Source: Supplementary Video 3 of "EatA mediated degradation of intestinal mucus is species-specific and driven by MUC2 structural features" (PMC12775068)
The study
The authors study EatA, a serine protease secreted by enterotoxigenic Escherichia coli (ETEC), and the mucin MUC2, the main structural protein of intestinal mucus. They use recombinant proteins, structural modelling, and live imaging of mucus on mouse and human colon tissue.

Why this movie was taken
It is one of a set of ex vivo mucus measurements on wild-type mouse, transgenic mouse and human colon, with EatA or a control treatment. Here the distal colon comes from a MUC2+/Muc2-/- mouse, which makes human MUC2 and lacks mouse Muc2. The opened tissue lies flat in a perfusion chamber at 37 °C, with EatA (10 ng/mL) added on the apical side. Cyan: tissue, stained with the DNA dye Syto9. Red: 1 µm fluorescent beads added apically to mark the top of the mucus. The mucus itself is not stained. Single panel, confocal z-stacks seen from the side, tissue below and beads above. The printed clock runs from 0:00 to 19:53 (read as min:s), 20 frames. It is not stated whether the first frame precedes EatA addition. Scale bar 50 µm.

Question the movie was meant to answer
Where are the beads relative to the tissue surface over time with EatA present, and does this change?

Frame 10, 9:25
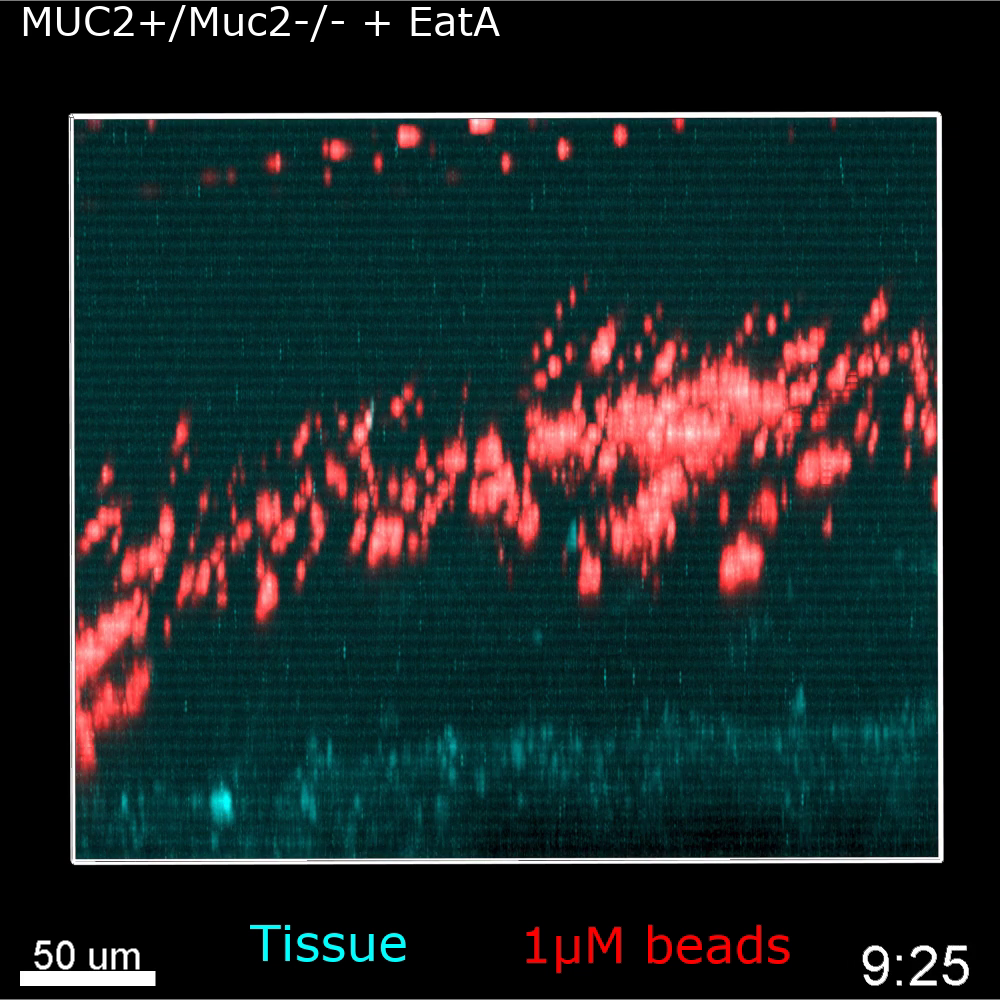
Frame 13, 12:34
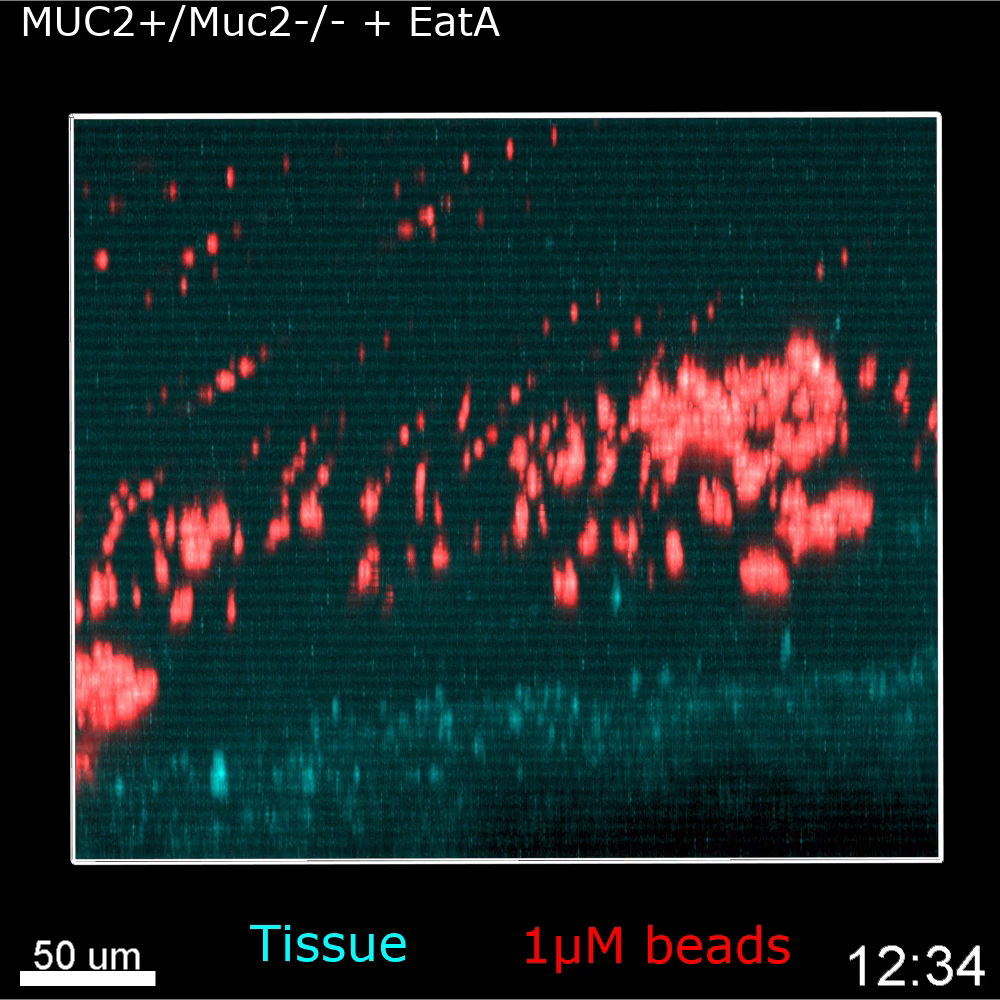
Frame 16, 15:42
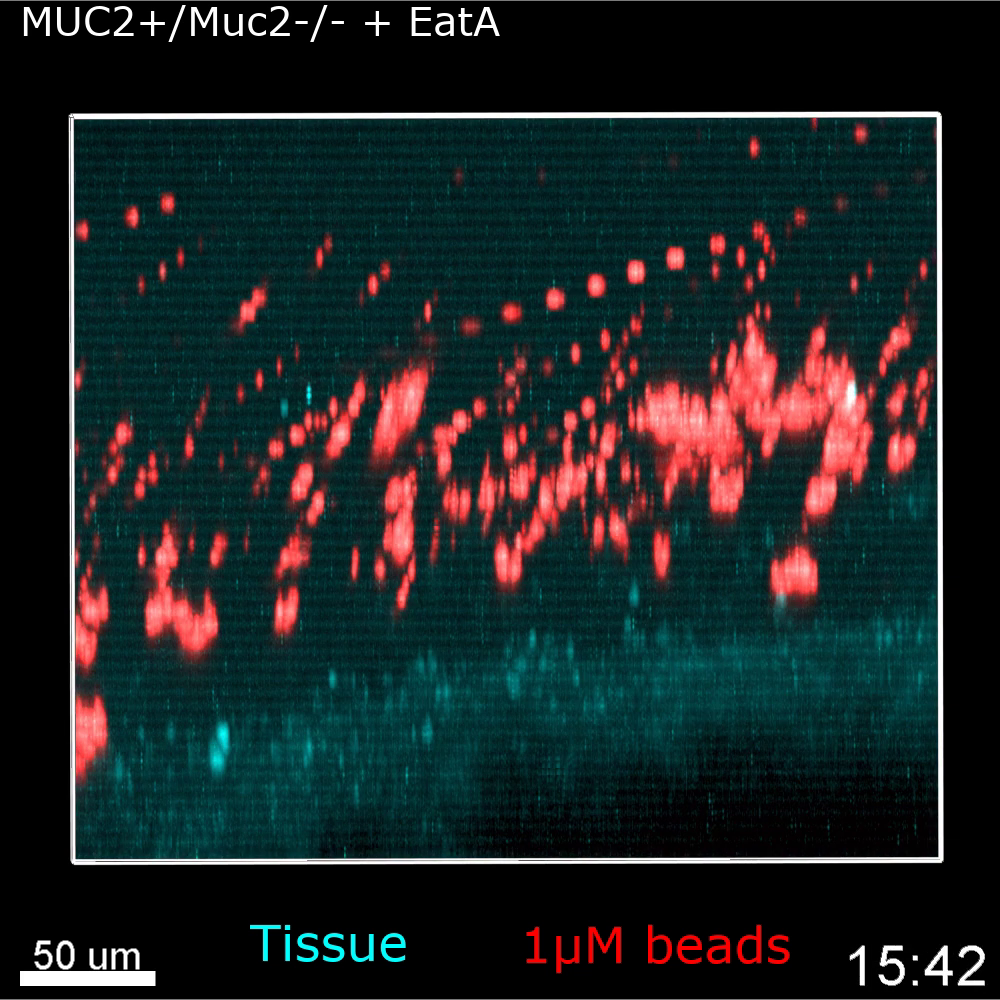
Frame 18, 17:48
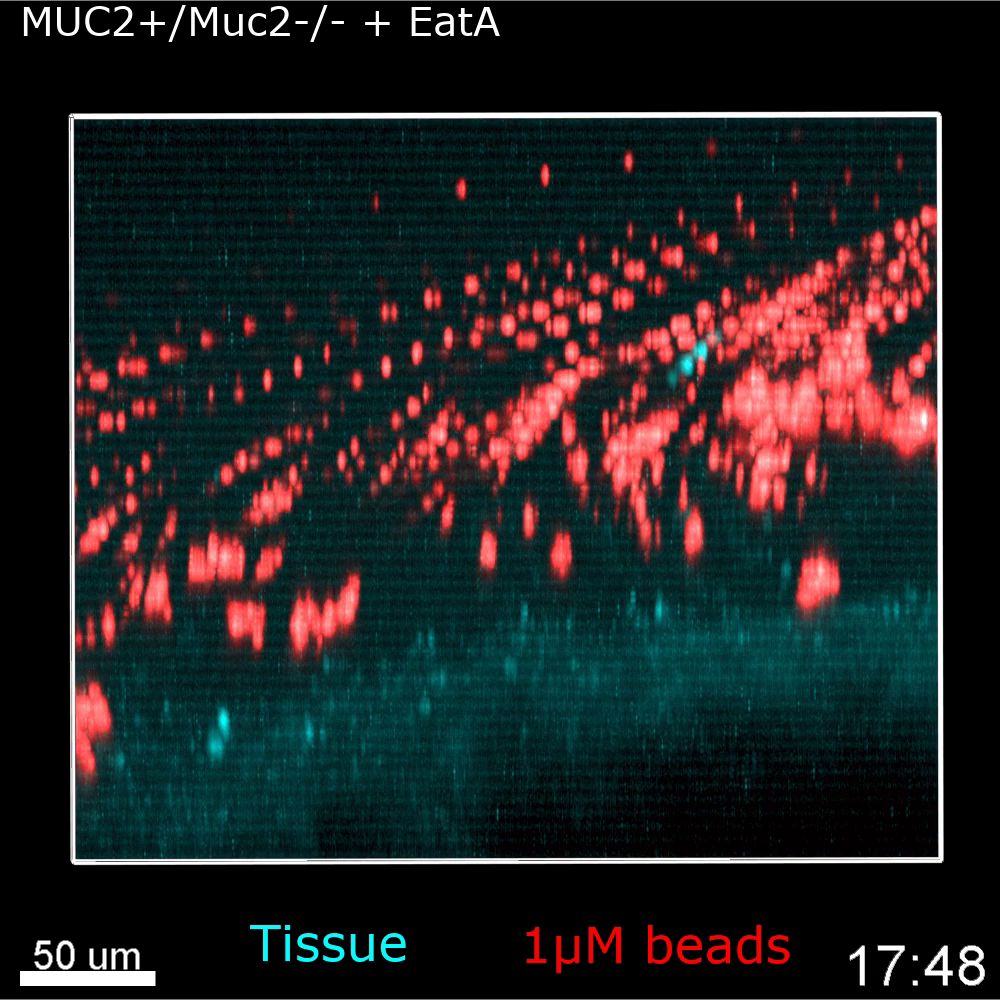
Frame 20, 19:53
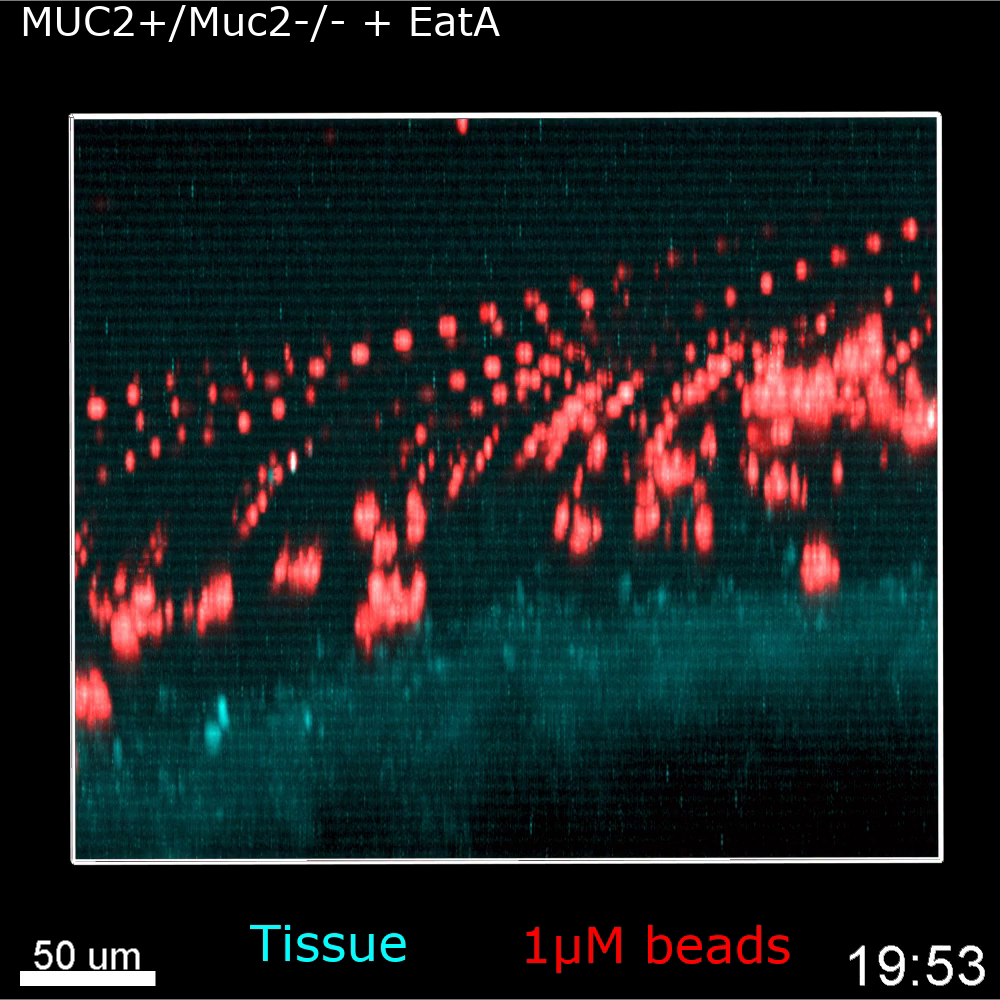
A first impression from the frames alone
Bead structures keep an almost constant height for about ten minutes while the epithelium rises toward them. Seen: from about 10:28 to 19:53 the larger deep clump stays within roughly 5 µm of one height and shifts about 25 µm sideways. The upper aggregate also keeps its height to within about 10 µm, while the epithelium beneath rises by roughly 35-45 µm. So after about 10 minutes most narrowing here is epithelial rise; bead sinking dominated earlier. Established: an unsupported compact clump of beads denser than water settles much faster than a single bead. Inference: residual gel probably still bears the clump's weight but no longer transmits the tissue's rise. It may compress slowly, lose water or escape sideways, or the clump may hang from mucus outside the projection. This is a different mechanical state from simple dissolution: weight is held while spacing is lost.

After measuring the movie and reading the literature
Tissue rises into a nearly stationary bead clump
In the last ten minutes of this one EatA movie the gap under a bead clump closes because the tissue moves up about 45 µm, not because the clump sinks; but bead layers also stay still over moving tissue in two of two wild-type movies whose mucus survives, so this alone is no sign of mucus digestion.

The mechanism cannot be tested in this movie: the mucus is unstained, depth is collapsed and no force was measured. The available specificity test went against an EatA-specific reading, since bead layers also failed to follow moving tissue in 2 of 2 wild-type movies, whose mucus the paper reports as not degraded.

The observation itself holds, in one movie. This assay reports only the distance between beads and epithelium, so I measured both in the fixed image volume. From 10:28 to 19:53 the main deep clump stays between 167.5 and 173.1 µm below the top, while the tissue edge beneath rises from 222 to 177 µm and the projected gap closes from 39 µm to about zero. Among other clumps, 6 of 6 with a usable tissue edge moved less than the tissue: 8.7 µm down to 7.0 µm up, against tissue rises of 10-35 µm. Three of the six sank 4.5-8.7 µm, so sinking still contributes there, and a seventh at the far left rose 10.8 µm, partly with the tissue. A tissue landmark on the left rises about 31 µm. Microscope drift would move beads and tissue together, so the explant really moves.

The account of the earlier phase needs correcting. In the first seven minutes the tissue fell 46-51 µm. Right-half beads fell with it; net sinking was clear only on the left.

In the one MUC2 control, tissue rises 24-30 µm and beads 27-36 µm, but the beads keep rising 7-13 µm after the tissue stops, so growth or swelling may explain part of that match. A free compact clump should fall tens of micrometres per minute by a Stokes estimate with assumed density and packing, so the clump is probably supported. Whether by soft gel beneath, mucus anchored at the side, or flow is unresolved. My best reading is ordinary explant motion under beads held in residual mucus.

The paper reports narrowing and clusters. Fig. 4C shows the raised tissue and thickness zero by 12 minutes, but plots only tissue-relative distance. The peer-review still marks the streaks as floating beads seen in several scans. Fig. S3 could not be displayed. The clocks suggest that the labels of Videos 1/2 and 5/6 are exchanged relative to Fig. 4; Videos 3 and 4 agree.

What is left as new is modest: in this movie tissue rise causes most of the late narrowing under the deep clump, and bead distance alone should not be read as mucus loss.

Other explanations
1. Clump held from the side by mucus outside the field: about 20%. For: lateral slide at constant height; 2 of 2 wild-type bead layers ignore tissue motion. Against: no strand visible, but mucus is unstained.
2. Flow offsets settling: about 15%. For: streaks are floating beads seen in several z-scans. Against: the clump holds height while neighbours pass.
3. Clump and tissue edge at different depths: cannot be excluded for the final contact; does not explain the rise seen on both sides.
4. Focus, stage or rendering change: about 3%. Against: fixed box; tissue and beads diverge in the same stacks.
5. Apparent rise from dye uptake or shed cells: about 5%. Against: texture and a landmark move too.
6. Mistaken identity: low over frames 13-20, moderate at frame 12.
These overlap and are not exclusive.

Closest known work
Nearest: PMC12775068 (opened), same movie, same narrowing and clusters. Left as new: splitting late narrowing into tissue rise and bead descent, and the finding that intact wild-type bead layers also fail to follow tissue.
PMC11529412 (opened in part): same 1 µm bead and Imaris distance assay on mouse colon, static stacks; no lab-frame motion in the passages read.
PMC3875541 (opened in part): thickness from charcoal-marked surface to epithelium by micropipette; no tissue-motion analysis in the passages read.
PMC3656315 (opened in part): RgpB cleaves the MUC2 C-terminal region and is predicted to dissolve the gel; biochemical.
PMC5434857 (opened, keyword search found no match; abstract read): StcE reduces inner mucus on human colon.

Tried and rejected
Focus or stage drift rejected. First edge detector on the other movies locked onto window limits; replaced by restricted windows and texture correlation. Clump match at frame 12 jumped and was dropped; the fixed local edge reading of a check was constant and replaced in a check. Upper-aggregate tracking unstable. Far-left clump edge reading invalid, so its tissue motion was taken from a check. Human movies gave no clean coupling test. 'Sinking dominated early' rejected for the right half. Fig. S3 panels could not be opened.

